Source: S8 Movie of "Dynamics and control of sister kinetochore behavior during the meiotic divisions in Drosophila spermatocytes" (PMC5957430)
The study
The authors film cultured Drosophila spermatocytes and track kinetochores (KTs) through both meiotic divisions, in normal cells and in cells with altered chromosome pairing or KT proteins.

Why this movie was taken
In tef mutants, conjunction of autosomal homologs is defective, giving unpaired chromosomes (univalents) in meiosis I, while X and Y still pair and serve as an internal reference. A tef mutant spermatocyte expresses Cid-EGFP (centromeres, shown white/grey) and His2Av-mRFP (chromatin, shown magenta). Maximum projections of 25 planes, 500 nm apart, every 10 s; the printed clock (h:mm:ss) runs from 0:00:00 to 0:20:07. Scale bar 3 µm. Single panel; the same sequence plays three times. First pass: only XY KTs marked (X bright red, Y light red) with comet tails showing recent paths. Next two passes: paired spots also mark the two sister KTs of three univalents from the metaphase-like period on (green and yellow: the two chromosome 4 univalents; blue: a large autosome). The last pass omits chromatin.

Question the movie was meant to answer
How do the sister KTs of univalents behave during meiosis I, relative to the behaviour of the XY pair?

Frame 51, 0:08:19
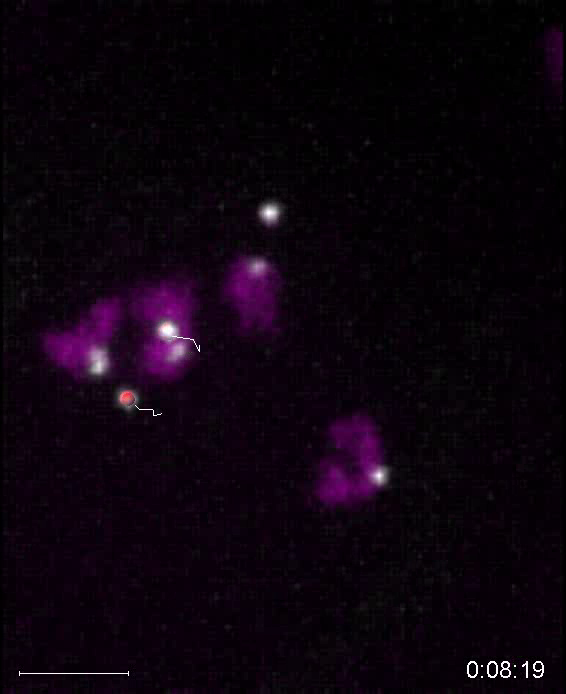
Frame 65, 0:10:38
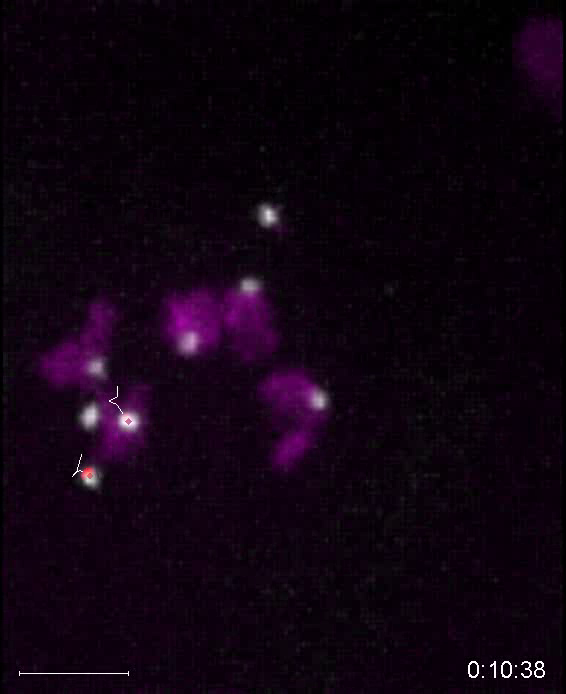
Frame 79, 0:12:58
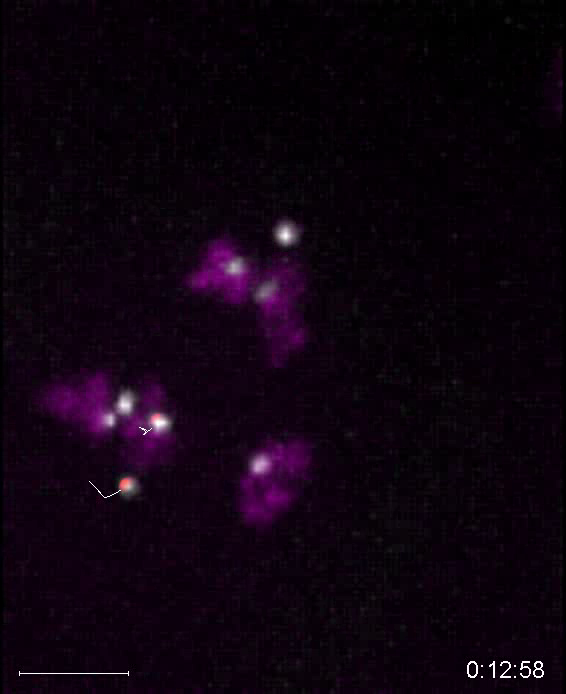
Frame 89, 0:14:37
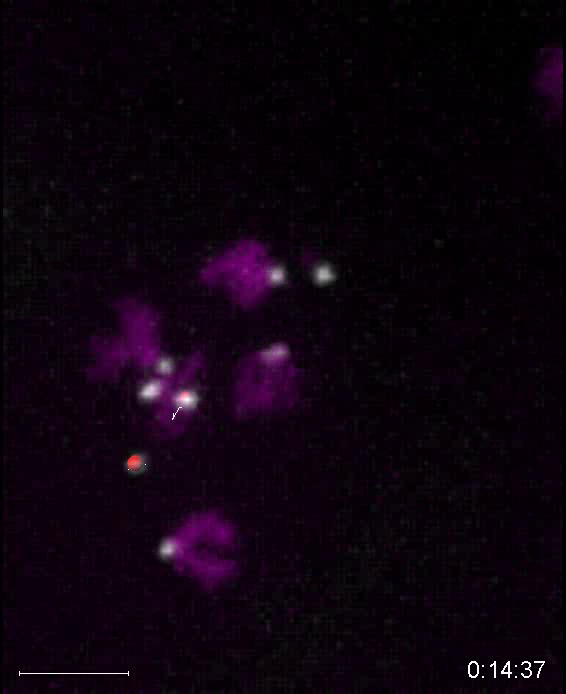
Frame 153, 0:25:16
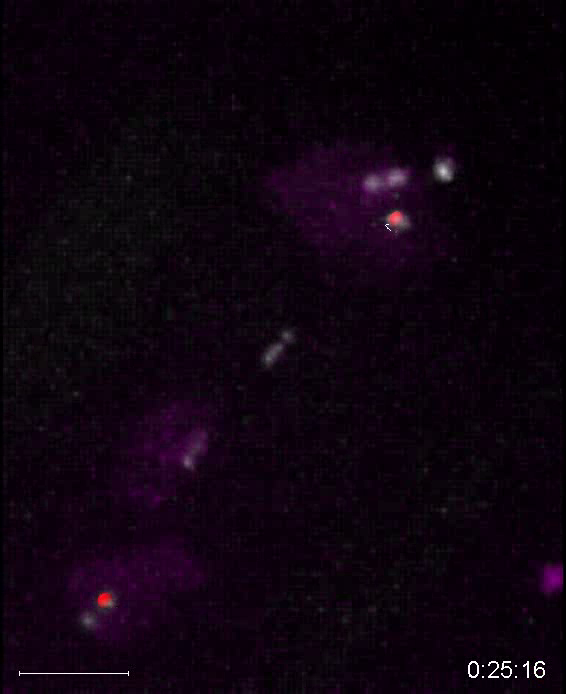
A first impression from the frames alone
Cell-wide outward shift one to two minutes before X and Y separate. Seen: between about 15:16 and 17:37 the outer large univalent retreats past X, the parked fourth chromosome shifts outward, and the straying large univalent moves back to it. The outermost centromeres widen from about 8 to 11 µm. In the same window X-Y spacing rises from about 1.7 to 2.7 µm, after ten minutes with no sustained rise. These chromosomes are not joined, so simultaneous outward movement suggests a change in spindle force or length across the cell, before homolog release. The XY widening could be the bivalent stretching under that force, or conjunction starting to yield. Univalents held from one pole would act as natural force probes that normal cells lack.

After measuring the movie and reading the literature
Known bivalent stretching beside univalents settling near poles
Just before X and Y separate in one mutant fly sperm-precursor cell, their centromeres drift further apart, as paired chromosomes also do in two normal cells, and most of the apparent whole-cell outward shift is two unpaired chromosomes finishing trips to the poles at different times.

This rests on one tef cell. A second tef cell, a pole marker, 3D univalent positions and an APC/C reporter were not available, so cause and spindle force are untested.

In normal fly male meiosis I, paired homologs are pulled towards opposite poles while a protein link holds them together. Here X and Y remain linked, and the other chromosomes move as unpaired univalents. The first reader saw everything shift outward one to two minutes before X and Y parted, and proposed a change in spindle force or length.

The distances quoted are real. The outermost pair goes from 8.4 µm at frame 92 to about 11 µm at frame 102. X-Y averages 1.82 µm in frames 89-94 and 2.85 in 106-111; rapid separation starts at 112-113. Earlier X-Y had ranged from 1.98 to 2.64 µm (frames 1-62), so only the last minute is exceptional. The authors' own curve shows the same rise, so tilt is an unlikely cause.

The movement is not shown to be cell-wide. Of four off-centre univalents, two move more than 1 µm, at different times. One was migrating before frame 79, paused at 89-92 and ran again at 93-98; the other ran around 98-101 and 105-106. The outermost span had swung from 10 to under 6 µm earlier.

Some measurements go against me. The main univalent's second run overlaps the first XY rise. The two parked univalents gain 0.4-0.8 µm from frames 89-94 by two of three origins, and one keeps 0.35-0.48 µm over frames 82-88, though almost nothing by the third. The tef XY rise (+57%) exceeds that of XY in S3 (about +14 to +23%) and S4 (+30%). Chromosome 4 does not stretch early in S3 but does in S4, so it cannot settle whether force rises for all.

Still, bivalents widen gradually before fast separation in both normal movies (2 of 2) and in Fig 4D, and the Methods say XY lags the others. The nearest paper marks the start of 'increased bivalent stretching' before the last links appear to break, and the delayed splitting of the sex bivalent. A tef study describes univalents jumping before settling near a pole; the source paper's class III univalents move poleward before the transition.

My reading, about 78% likely, is known pre-separation stretching of XY coinciding with two univalents reaching poles. An early force or length increase acting on univalents too (about 14%) remains possible. What is new is only an unreplicated coincidence in time.

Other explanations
A. Cell-wide spindle lengthening or force increase before homolog release (the first reader's). About 14%.
- For: P's second run overlaps the first XY rise; the upper polar pair gains 0.4-0.8 µm from f89-94 by two of three origins; A2 keeps a 0.35-0.48 µm gain over f82-88; the XY rise is larger than in the controls; in S4 all four bivalents, chr 4 included (1.20 to 2.18 µm, f5-11), widen together.
- Against: 2 of 4 univalents carry nearly all the movement, at different times; the gain almost disappears with central chr 4 as origin; the chr 4 gain mostly restores its f82-88 position. In S3 chr 4 stays at 0.73-0.78 until f415 while the other three widen, so controls disagree on whether every chromosome stretches at once. No pole marker.

B. Spindle tilting into the focal plane. About 6% as main cause.
- For: the movie is a projection, and the P-to-chr 4 axis rotated from 92° to about 65° between f70 and f92; univalent z is unavailable.
- Against for XY: Fig 7D rises too, and the in-plane axis angle stays near 60°.

C. Tracking, overlay or splice error. About 2%.
- Against: one missed spot before f121, and X-Y from marker colour agrees with linked spots.

D. XY conjunction starting to yield versus elastic stretch of an intact link. A refinement of (1); undecidable here without a conjunction or separase reporter.

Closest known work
- PMC7529252 (opened by keyword passages; UNO cleavage by separase). Nearest. S7 Fig legend marks when 'increased bivalent stretching started' and, later, when the final autosomal linkages were apparently severed, and notes 'characteristic delayed splitting of the sex chromosome bivalent'. Same: stretch before rapid separation, XY last. Also: uno univalents eventually reach stable positions preferentially near the poles, followed by anaphase onset. Differs: that figure is not a tef cell and has no univalent positions aligned to XY. Figure itself not viewed.
- PMC9612826 (opened by passages; tef mutants). Univalents jump between poles, then adopt a relatively stable position off the equator near a pole; anaphase scored from XY. Differs: no claim about the last minutes before onset in passages read.
- PMC4847790 (opened by passages) and PMC9767379 (opened by passages): separase and conjunction background only.
- PMC7101234 (search result only, not opened; C. elegans unpaired X under tension): a lead only.
Left as new: only the timing overlap of univalent movement with XY stretch in one tef cell, which is an unreplicated coincidence.

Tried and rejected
- Outermost span as a proxy for spindle length: rejected because it follows whichever univalent is jumping (10.2 µm at f16, 5.6 at f37, 8.7 at f94, 11.1 at f103).
- Shared outward step tested with three origins (XY midpoint, mean of four central chromosomes, central chr 4): P and A3 move under all three; parked chr 4 and A2 shift by amounts that depend on the origin. Not a clean negative.
- Chr 4 as a yardstick of universal force: S3 says no early stretch, S4 says stretch; inconclusive.
- Tilt as the cause of the XY rise: disfavoured by the Fig 7D curve.
- S7 (mnm) as a replicate: no XY bivalent to align to.
- S3 tracking after f421 and S4 after f18 lose spots and were not used; S4 frames 1/2, 8/9 and 16/17 give identical or near-identical distances (apparent repeats), so its time resolution is lower than the frame count suggests.
- General literature searches on pre-anaphase stretching returned nothing closer.

